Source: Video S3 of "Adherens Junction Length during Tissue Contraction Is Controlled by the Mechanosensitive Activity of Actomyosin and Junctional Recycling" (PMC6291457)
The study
The authors use dorsal closure in living Drosophila embryos, in which the amnioserosa tissue contracts, to ask how cells control the length and integrity of their adherens junctions. They combine imaging, laser cuts, genetic changes and mechanical perturbation.

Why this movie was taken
It is the wild-type case of the stretching experiments. An embryo glued to a glass-bottomed dish is squeezed with a small cover glass lowered by a micromanipulator, which stretches the amnioserosa; the force itself was not controlled. A group of amnioserosa cells is filmed before and during the stretch by spinning-disk confocal microscopy. Green: myosin II (Sqh-GFP). Magenta: E-cadherin-Tomato, marking the adherens junctions. Single merged panel. The printed clock runs from 0 to 360 s over 61 frames (about 6 s apart if evenly spaced). The moment the stretch is applied is not stated. Scale bar 10 µm.

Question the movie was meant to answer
Do the shape and area dynamics of amnioserosa cells, their junctions and the distribution of myosin II change when the tissue is stretched from outside, and if so how?

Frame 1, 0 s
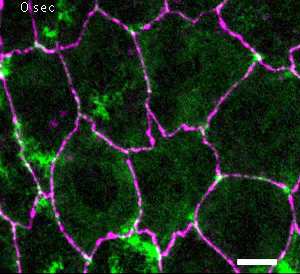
The amnioserosa is a thin epithelial sheet whose contraction helps close the dorsal opening of the *Drosophila* embryo. E-cadherin joins each large, flat cell to its neighbours in a continuous apical belt, and an actomyosin network beneath the apical surface pulls on that belt. In this tissue the medial network is known to assemble and disperse in pulses over a few minutes, so cell areas oscillate and junctions repeatedly shorten and lengthen. Junctions must therefore take up slack or add length without breaking, and the external stretch tests how they and myosin respond when load is imposed.

The tissue here looks unstretched and is probably in its normal pulsing state. Neighbouring cells appear to be in different phases: a few hold dense Sqh-GFP clusters, either mid-apically or against a junction, while most show only diffuse myosin. E-cadherin outlines every cell without obvious gaps, but tension seems uneven. Some junctions run straight or smoothly bowed, whereas others fold into zigzags, notably along the lower edge of the central cell, suggesting more membrane and cadherin than the distance between vertices requires. Such slack could straighten first under stretch. Myosin also collects at several vertices, where junctional cables may be anchored. One frame cannot show whether any cluster is growing or dissolving.

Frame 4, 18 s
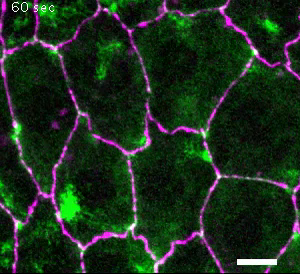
By the printed clock 60 s have passed, and the amnioserosa is still pulsing, with no tissue-wide stretch evident. The rounded cell left of the central cell starts a contraction. Diffuse Sqh-GFP gives way to a loose web beside its left junction by 40 s, then to a dense focus by 60 s, with faint strands running toward its lower vertex with the central cell. Local myosin assembly and actomyosin compaction probably both contribute. The cell narrows, its lowest vertex moves inward by 2–3 µm, and the bowed junction with the central cell straightens and shifts inward, as expected if the medial network is pulling on it.

Myosin disperses in the tapered neighbour on its left and dwindles in the cell below, so the cells remain out of phase. The central cell's junction with its right-hand neighbour also straightens as myosin gathers there. Endogenous force can therefore take up slack locally, although the zigzag lower edge persists. E-cadherin outlines stay largely continuous.

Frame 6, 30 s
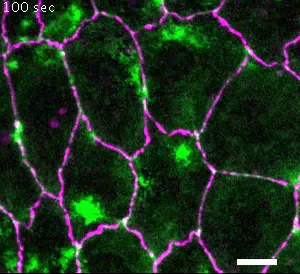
The rounded cell left of the central cell carries its contraction through, between 60 and 100 s on the printed clock. Its dense Sqh-GFP focus leaves the left junction and travels 4–5 µm inward. The strands reaching toward the lower vertex shared with the central cell thicken by 80 s, then are mostly gone by 100 s, probably drawn into the focus. That vertex moves about 2.5 µm toward it, and the cell narrows at focus level while bulging above, so traction is local rather than a uniform squeeze.

Neighbours pay out junction: the short contact at its left vertex lengthens and straightens, and the left half of the central cell's zigzag edge loses its folds, while the right half stays slack. The central cell's own cluster also moves medially as its right vertices shift inward 1–2 µm. Myosin rises in two upper cells and fades at the upper right. This convergence argues against applied stretch yet. E-cadherin outlines hold.

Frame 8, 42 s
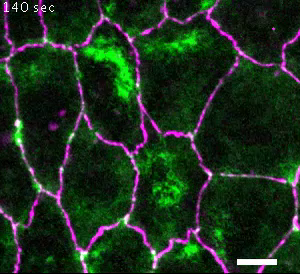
Contractile activity passes on between 100 and 140 s on the printed clock: the rounded cell left of the central cell relaxes while the tall cell above it begins a pulse. In the rounded cell the Sqh-GFP focus shrinks by 120 s and is gone by 140 s, and the lowest vertex moves back out about 2.5 µm. Its lower left junction lengthens by a similar amount with E-cadherin still continuous, so that inward pull was reversible.

In the tall cell, myosin beside the right junction spreads into an arc beneath the upper edge by 120 s, then thickens and pulls free of the junction. The upper half narrows by about 3 µm, drawing in both flanks, while the myosin-poor lower half barely changes. The cell to its right also narrows around a myosin band.

The central cell's focus loosens as a separate, open mesh appears medially, probably new assembly. The right part of its lower edge stays folded, and neighbours still move in opposing directions, so stretch is not evident.

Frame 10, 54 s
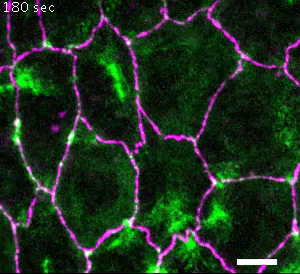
The amnioserosa keeps pulsing between 140 and 180 s on the printed clock, with activity concentrating around the central cell's folded lower edge. The central cell's open mesh compacts by 160 s, as a fresh assembly would, but by 180 s it has left the middle and Sqh-GFP is dense beside that edge. A faint patch already there at 160 s suggests sequential assembly as well as possible flow.

Myosin now flanks the edge on both sides. Its left half refolds as its end vertices draw about 1 µm closer, and the right half's folds sharpen. Local contraction thus brings vertices together faster than junction is removed, probably leaving E-cadherin-rich membrane to buckle.

The right-hand neighbour condenses its own cluster, and its two junctions meeting the central cell's right vertex shorten by about 1 µm. The left tapered cell starts a pulse and narrows at its top. In the tall cell, myosin compacts and fades without clear re-expansion. These opposing movements still argue against applied stretch.

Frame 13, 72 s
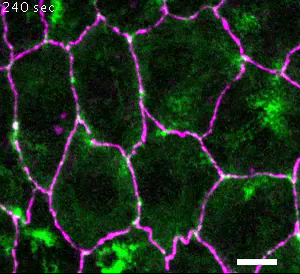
The amnioserosa passes from contraction to relaxation around the central cell between 180 and 240 s on the printed clock, while pulses start elsewhere. The central cell disassembles most of its Sqh-GFP network beside the folded edge by 200 s, and the last focus near its lower left vertex is gone by 240 s. Its right vertices move outward 1.5–2.5 µm, and the junction running down to its lower right vertex lengthens by about 1.5 µm, with E-cadherin still continuous.

The lower edge stays folded as its end vertices draw roughly 1 µm closer. Myosin loss alone therefore does not remove the slack.

The tall cell also loses its myosin and widens by about 1 µm, so its re-expansion was delayed rather than absent. Fresh myosin builds in the cell above the left pair, whose shared upper vertices rise toward it, and in the large cell at right. The cell below enriches myosin while widening, perhaps load-triggered recruitment or simply an early pulse. Some net spreading is visible, but it is too uneven to identify applied stretch.

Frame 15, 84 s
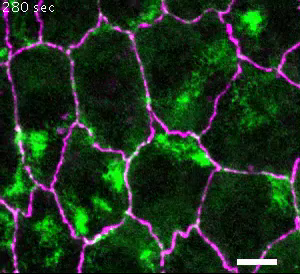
The rounded and central cells start new pulses together between 240 and 280 s on the printed clock. The rounded cell gathers diffuse Sqh-GFP into loose webs by 260 s, then dense foci beside its right junction and near its lowest vertex. Its lower vertices move inward by about 3 µm and its bowed left junction straightens. Contraction recurs about 200 s after its earlier pulse, suggesting medial assembly is reset and repeated.

The central cell joins separate patches into a band under its upper edge, while its upper right junction shortens by about 2 µm. The rounded cell's pull probably draws out the left half of the folded edge, which smooths; the right half stays zigzagged.

The left tapered cell narrows around new myosin. The cell below compacts its network, then loses most of it, favouring an ordinary pulse over load-triggered recruitment. Several cells now recruit myosin at once, but without tissue-wide enlargement, so stretch remains unproven.

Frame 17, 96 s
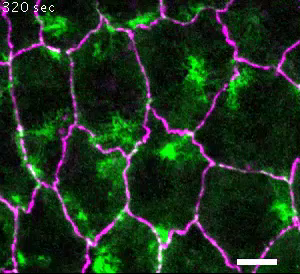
The central cell carries its pulse to completion while the rounded cell ends its own, so they fall out of phase between 280 and 320 s on the printed clock. The central cell compacts its band of Sqh-GFP into one focus that pulls away from the upper right junction. Both upper right vertices move inward about 1.5 µm and that junction crinkles, another case of contraction probably outpacing junction removal. Fresh myosin also fills its lower corner, yet the right half of the lower edge stays folded.

The rounded cell disperses its foci mainly after 300 s. Its left vertex still moves inward, however, perhaps pulled by neighbours. Above it, the tall cell assembles a new mesh against their shared edge, which folds more deeply. The upper right cell gathers scattered patches into a medial focus, while the lower left cell loses myosin and widens slightly. E-cadherin outlines hold, and this local inward movement again argues against applied stretch.

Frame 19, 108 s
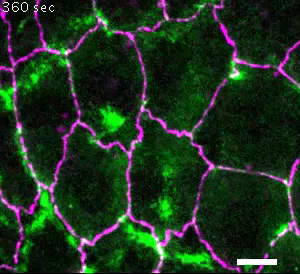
The central and tall cells swap roles between 320 and 360 s on the printed clock. The central cell's Sqh-GFP focus shrinks by 340 s and is gone by 360 s, while a separate focus appears about 13 µm lower. The faint streak there at 340 s suggests new assembly more than transport. The rounded cell loses its myosin and re-expands, its left and lowest vertices moving out 1–1.5 µm. Its junction with the central cell straightens and lengthens by about 2 µm with E-cadherin continuous.

The tall cell compacts its mesh into a dense focus that moves 2–2.5 µm off the shared edge. The cell narrows by about 2 µm at that level, yet the edge stays folded.

Below, myosin-rich bands form along the left half of the folded edge and beneath its right half, and the lower left cell starts a pulse. The upper right cell disassembles its focus. Widely separated vertices keep almost the same spacing, so there is still no sign of applied stretch.

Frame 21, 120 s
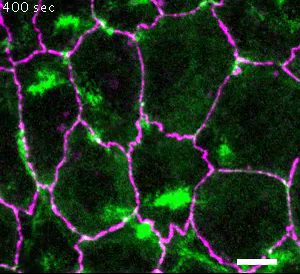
The central cell turns its new lower focus into a full pulse between 360 and 400 s on the printed clock, soon after its upper focus dissolved, so a pulse seems to belong to part of the apical cortex rather than the whole cell. Sqh-GFP thickens by 380 s and spans much of the lower cell as a transverse band by 400 s. The lower vertices draw together by about 2.5 µm, while the upper width barely changes and the lower edge's folds deepen. The rounded cell's lower right junction lengthens by about 1.3 µm as its shared vertex is pulled away, with E-cadherin continuous, and myosin then gathers there, perhaps in response to load.

Below the folded edge, one myosin band rounds into a dense focus while the other frays into strands. The tall cell's focus breaks up by 380 s, leaving a patch nearer its left junction, without clear re-expansion. The left tapered cell compacts its mesh and narrows slightly, and the large right cell starts a focus. Distant vertices keep their spacing to within about 1.5 µm, so stretch is still not evident.

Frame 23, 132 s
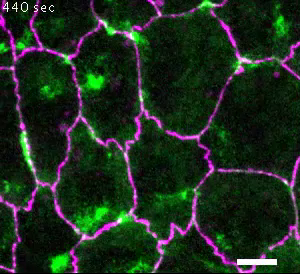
The central cell ends its lower pulse between 400 and 440 s on the printed clock as myosin activity shifts to its left neighbours. Its Sqh-GFP band thins toward the right junction by 420 s, leaving a fine strand with a small focus there by 440 s, probably the last anchored part of the network. Its upper and lower vertices spread by 1–2 µm, and the upper edge loses its folds as that slack is paid out, but the lower edge stays zigzagged.

The rounded cell builds a dense web along its lower right junction, which shortens by about 1.5 µm and reverses the recent lengthening. This fits load-triggered recruitment, though an ordinary pulse would look similar.

The tall cell assembles a mesh that compacts into a medial focus, and it narrows by about 1.5 µm at that level. The left tapered cell disperses its myosin and widens beside it. The large right cell's focus dissolves without a full pulse. The right-hand neighbour widens by about 1.5 µm, but spacing elsewhere barely changes, so stretch remains unproven.

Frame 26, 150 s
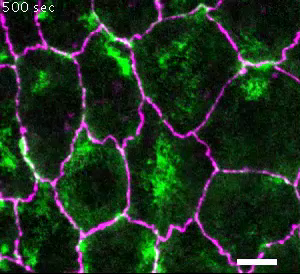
The tall cell and the large cell on its right now shorten their shared junction between 440 and 500 s on the printed clock. The tall cell's medial focus frays by 460 s as strands reach this junction, and dense Sqh-GFP sits beside it by 480 s. Myosin also flanks its lower end in the right-hand cell. The junction loses about 5 µm, from 19 to 14 µm, without crinkling, so contraction here is probably matched by junction removal or compaction.

Its lower vertex rises about 3.5 µm, drawing the folds out of the central cell's upper edge with the large right-hand cell, though its edge with the tall cell stays crinkled at its lower end. The central cell meanwhile loses its last anchored focus, and the kinked right junction there straightens. A faint medial patch at 460 s then grows into a tall mesh.

The rounded cell's web compacts and disperses while new myosin forms at its upper corner. The lower edge's left half straightens; its right half stays folded. At upper right, another myosin-rich junction shortens by about 2.5 µm. Such opposing movements still argue against applied stretch.

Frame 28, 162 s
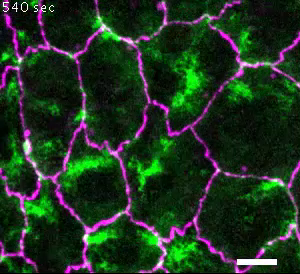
Contraction passes from the tall cell to its right-hand neighbour between 500 and 540 s on the printed clock. The tall cell disperses its Sqh-GFP by 540 s and widens by about 1.5 µm, so their recently shortened junction regains roughly 1 µm. The neighbour meanwhile gathers scattered myosin into a dense medial focus. Its junction with the central cell changes from smooth to sharply stepped as the end vertices draw nearly 3 µm closer, mostly by 520 s: contraction probably outpaces junction removal here, unlike in the preceding shortening.

The central cell compacts its mesh toward its upper half, then breaks it into fragments. The rounded cell turns its corner patch into a thick band beneath the upper edge while its lowest vertex moves inward by about 2 µm. The right-hand cell builds myosin at its upper right vertex, which moves inward 2–3 µm.

Vertices at both flanks converge, so the field narrows slightly, opposite to stretch. E-cadherin thins at one spot between the tall and central cells, but their junction does not visibly separate.

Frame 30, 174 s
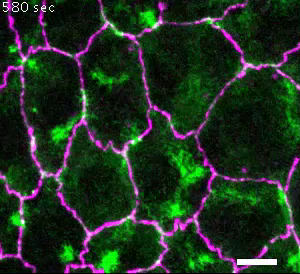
The central cell begins a new pulse as its neighbours on both sides relax between 540 and 580 s on the printed clock. Its fragments of Sqh-GFP disperse by 560 s while a separate focus forms above the folded edge, and a mesh then appears near the right junction by 580 s. The cell narrows by about 2.5 µm at mid-height and the folded edge stays zigzagged.

The rounded cell loses its band and its upper edge lengthens by nearly 2 µm. The tall cell's right-hand neighbour disperses its focus, and their shared junction regains almost 3 µm with continuous E-cadherin, so most of the earlier shortening was reversible.

Myosin gathers where E-cadherin had thinned between the tall and central cells, and that junction shortens by about 2 µm and kinks; reinforcement is possible, though coincidence is not excluded. The left tapered cell and the cell below condense dense foci. The tall and rounded cells together lengthen by about 2.5 µm as they relax, while the upper right and central cells together shorten by about 1 µm, so the movement is still local rather than a tissue-wide stretch.

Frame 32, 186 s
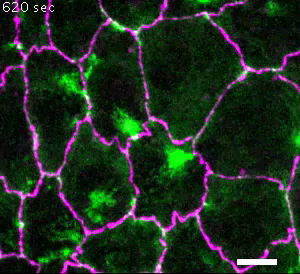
The central and tall cells contract at either end of the central cell's upper boundary between 580 and 620 s on the printed clock. The central cell concentrates its Sqh-GFP mesh into a dense focus by 600 s while its separate lower focus disperses. By 620 s a pointed arm reaches the upper right junction, whose shared upper vertex has moved down about 2 µm, suggesting local anchorage.

The tall cell builds a focus against its edge with the central cell. The edge's ends draw nearly 3 µm closer and it crumples sharply, without separating where E-cadherin had thinned. The vertex at the focus's right end descends about 2.5 µm, while the tall cell's right junction lengthens by about 3.5 µm with continuous E-cadherin. At about 21 µm it has now regained all of the length it lost by 500 s.

The rounded cell starts a medial mesh, and the tapered and tall cells flank a shortening shared junction with myosin. The cell below loses its focus and expands. Contraction and lengthening still balance locally, without evident applied stretch.

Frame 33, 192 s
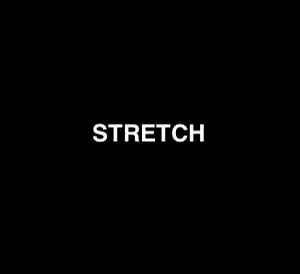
The amnioserosa is out of view here: a "STRETCH" card replaces the image, separating the unstretched recording from the stretched one. The cells' immediate response to load cannot be read from it, nor can the time elapsed. The card supports the earlier reading that everything up to 620 s on the printed clock was endogenous activity.

That baseline is clear. Medial myosin assembles and disperses out of phase between cells, junctions shorten and re-lengthen by a few micrometres with E-cadherin largely continuous, and some stay folded. At the last view the central and tall cells held dense Sqh-GFP foci beside crumpled junctions, while the central cell's lower edge still carried slack.

If external tension exceeds these local pulls, folds should probably straighten first and cells widen together. Whether myosin then stays medial or moves to the junctions would show whether the cortex responds to load or is only passively extended.

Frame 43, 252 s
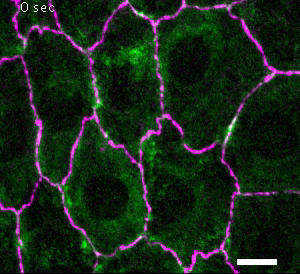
The stretched amnioserosa holds its cells at a larger area, with few medial myosin foci. The printed clock restarts at 0 s, so neither the time since loading nor the immediate response is known. The cells have kept their neighbours and can be recognised: the upper middle cell is the tall cell, the lower left and lower right are the rounded and central cells, and the upper right is the tall cell's right-hand neighbour. Five complete cells now cover about 2,800 µm², against 2,080 µm² at 620 s and at most 2,650 µm² before stretch. The group is 15–20% longer and wider, so this is more than pulses relaxing together.

Most cells show only diffuse Sqh-GFP, with one loose medial patch in the tall cell. Myosin marks some junctions, most strongly the smoothly curved right-hand one, but the balance between borders and cell centres is still within its unstretched range. Round myosin-free areas about 10 µm wide are probably nuclei; similar ones were visible before stretch.

Slack has not simply been pulled straight, as I suggested. The central cell's folded lower edge spans nearly 20 µm instead of 16 yet still zigzags, so border length was probably added as well. E-cadherin is mostly continuous; it fades where one curved junction nears its right vertex, through thinning or leaving focus.

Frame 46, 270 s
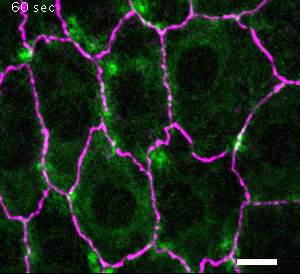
The stretched amnioserosa still assembles myosin foci, but over this minute they barely deform the cells. In the upper middle cell the loose medial Sqh-GFP patch fades while a compact focus grows near the upper left vertex. The lower right cell condenses its patch beside the stepped junction, and other foci form near vertices at the upper left, top and lower left. My earlier impression of few foci was therefore partly a moment between assemblies, although these mostly sit near cell edges.

Allowing for a whole-field drift after 40 s, most vertices keep their spacing to within about 1 µm. The clearest local change is beneath the lower left cell, whose bottom junction straightens and lengthens by roughly 1 µm as myosin gathers at its left vertex. Unstretched pulses often moved vertices 2–3 µm, so external tension probably resists contraction here.

Myosin persists on the right-hand curved junction. The E-cadherin gap near it neither closes nor widens, and existing folds remain.

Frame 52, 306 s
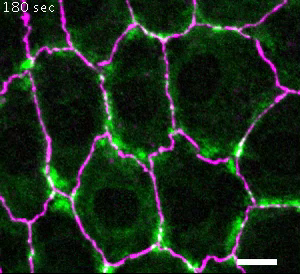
The stretched amnioserosa shifts much of its visible myosin to the cell borders between 60 and 180 s on the printed clock, as load-triggered cortical recruitment would predict. The compact foci in the upper middle and lower right cells fade by 120 s. Sqh-GFP meanwhile builds along junctions and at vertices: the straight right-hand border brightens by 100 s, a patch beside the lower right cell spreads into a band along its side, and clusters flank the lower left vertices. Across five cells the border signal rises by about 40% while the centres stay dim and flat, so this looks like redistribution or local assembly rather than a general rise.

The upper and lower vertices gradually draw 1.5–3 µm closer, shortening several cells together with little narrowing, and their combined area falls by about 4%. The cells shrink smoothly, without the swings of a pulse. The cortex may thus be contracting against the load, though tissue recoil could contribute. The myosin-lined lower left edge of the upper middle cell shortens by about 1.5 µm and keeps its kinks. Myosin also accumulates beside the right-hand E-cadherin gap, without visible cell separation.

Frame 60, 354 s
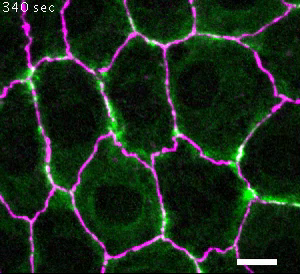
The stretched amnioserosa keeps contracting along one axis between 180 and 340 s on the printed clock, while myosin stays mostly cortical. Upper and lower vertices converge steadily by 3–5 µm in all, with no narrowing, and no medial Sqh-GFP focus forms. Five cells together lose another 7–8% of their area without oscillating. This resembles sustained shortening more than the earlier out-of-phase pulses.

Cortical clusters still turn over: those at the lower left vertices shrink, a patch at an upper vertex builds from 200 s, peaks around 260 s and is mostly gone by 340 s, and the band beside the lower right cell concentrates into a focus at its upper right vertex. Convergence continues as several clusters fade, so recoil or contraction beyond the field probably contributes.

The long left junction loses about 3 µm yet stays smooth, and the border between the two lower cells shortens by about 1 µm likewise. Junction removal probably keeps pace there. The stepped edge beneath the upper right cell, now lined by myosin, smooths without its ends separating, losing nearly 2 µm of contour. Outside pulling is therefore unlikely to explain it, and local contraction or removal is likelier; other zigzags persist. E-cadherin outlines show no visible separation.

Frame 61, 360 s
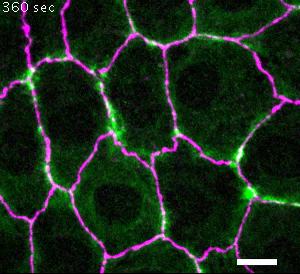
The stretched amnioserosa barely changes between 340 and 360 s on the printed clock, and its myosin stays cortical. Sqh-GFP persists along the lower left edge of the upper middle cell, at the upper right vertex of the lower right cell and on the right-hand curved border, while cell centres hold no focus. Upper and lower vertices approach by about 0.5 µm, too little to tell whether the convergence has slowed. Zigzags persist and E-cadherin shows no break.

Cells have now gone about 240 s without a clear medial focus. Before stretch, the rounded cell pulsed again after about 200 s and neighbours were out of phase, so a chance lull is unlikely. Nor has any complete cell made an area swing during this recording. Load probably favours myosin at junctions over medial pulsing, perhaps reinforcing them. A slightly deeper imaging plane could hide some medial myosin, but the probable nuclei look much as they did before stretch, when medial foci were bright, so this is unlikely to be the main explanation.

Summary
Amnioserosa cells pull on E-cadherin-linked borders with apical actomyosin, while those borders fold, shorten or lengthen without opening. Before stretch (printed clock 0–620 s), medial myosin condensed and dispersed, neighbours being mostly out of phase, and each cell contracted while its own medial myosin was high. The rounded cell was smallest at 100, 300 and 540 s, within the 1.5–6 min periods known for this tissue (PMC4656187). Pulses shifted vertices by 2–4 µm, some borders crumpled, and the central cell's lower edge stayed folded. Beneath the pulses, five complete cells together lost about a fifth of their area.

The stretched recording restarts at 0 s with the same cells about 35% larger. Small foci near vertices faded by 120 s, myosin rose at borders and vertices until about 240 s, and no clear medial focus appeared afterwards. The cells then shrank smoothly by about 11% by 360 s, shortening along one axis by 5–9 µm.

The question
Yes, in this embryo. Frames labelled 0–186 s show pulsing cells, fluctuating junctions and medial myosin; frames labelled 252–360 s show larger cells, cortical myosin and almost no pulsing. Around the slow trend, cell areas varied by 5–9% before stretch and by about 1% afterwards. The border-to-centre myosin ratio was 1.2–2.0 before, 1.8 at the start of the stretched recording and about 3 by 240 s, so the shift to junctions built up during it. Junctions stayed largely continuous.

The cells started longer and wider than at 620 s, and each was still larger at the end. The folded edge grew longer yet stayed zigzagged. The onset is missing (card at 192 s), strain was not measured and this is one embryo. Focus is an unlikely explanation: probable nuclei look alike before and after, and a companion recording of apparently the same cells shows medial foci back within about 100 s, probably after release. In the study's Rab5DN stretch, ruffled cells keep forming medial foci, so taut junctions may be what triggers the shift.

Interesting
1. The central cell lost its upper focus as a separate lower one formed (320–400 s, unstretched). Pulses may belong to cortical subdomains. Fairly sure of the sequence, less so of its independence; image Rho1 activity and myosin together, or inhibit Rho optogenetically in half a cell.

2. The tall cell's right border lost about 5 µm smoothly (440–500 s) and regained it all by 620 s, whereas a neighbouring border crumpled while losing 3 µm (500–540 s). Their speeds were similar, about 0.08–0.1 µm/s, so speed alone does not decide whether a border buckles; pull direction or removal capacity might. Moderately sure; measure contour length and cadherin density, and block endocytosis.

3. Under stretch, area kept falling at about 2% per minute without medial foci, as fast as before stretch. One myosin-lined border lost about 3 µm of contour while its ends stayed 16 µm apart, so it shortened from within. Junctional myosin could drive both, which would fit strain-dependent myosin recruitment to junctions in the germband (PMC9672098), but tissue recoil is possible. Unsure; cut junctional or medial networks with a laser, and release the load.

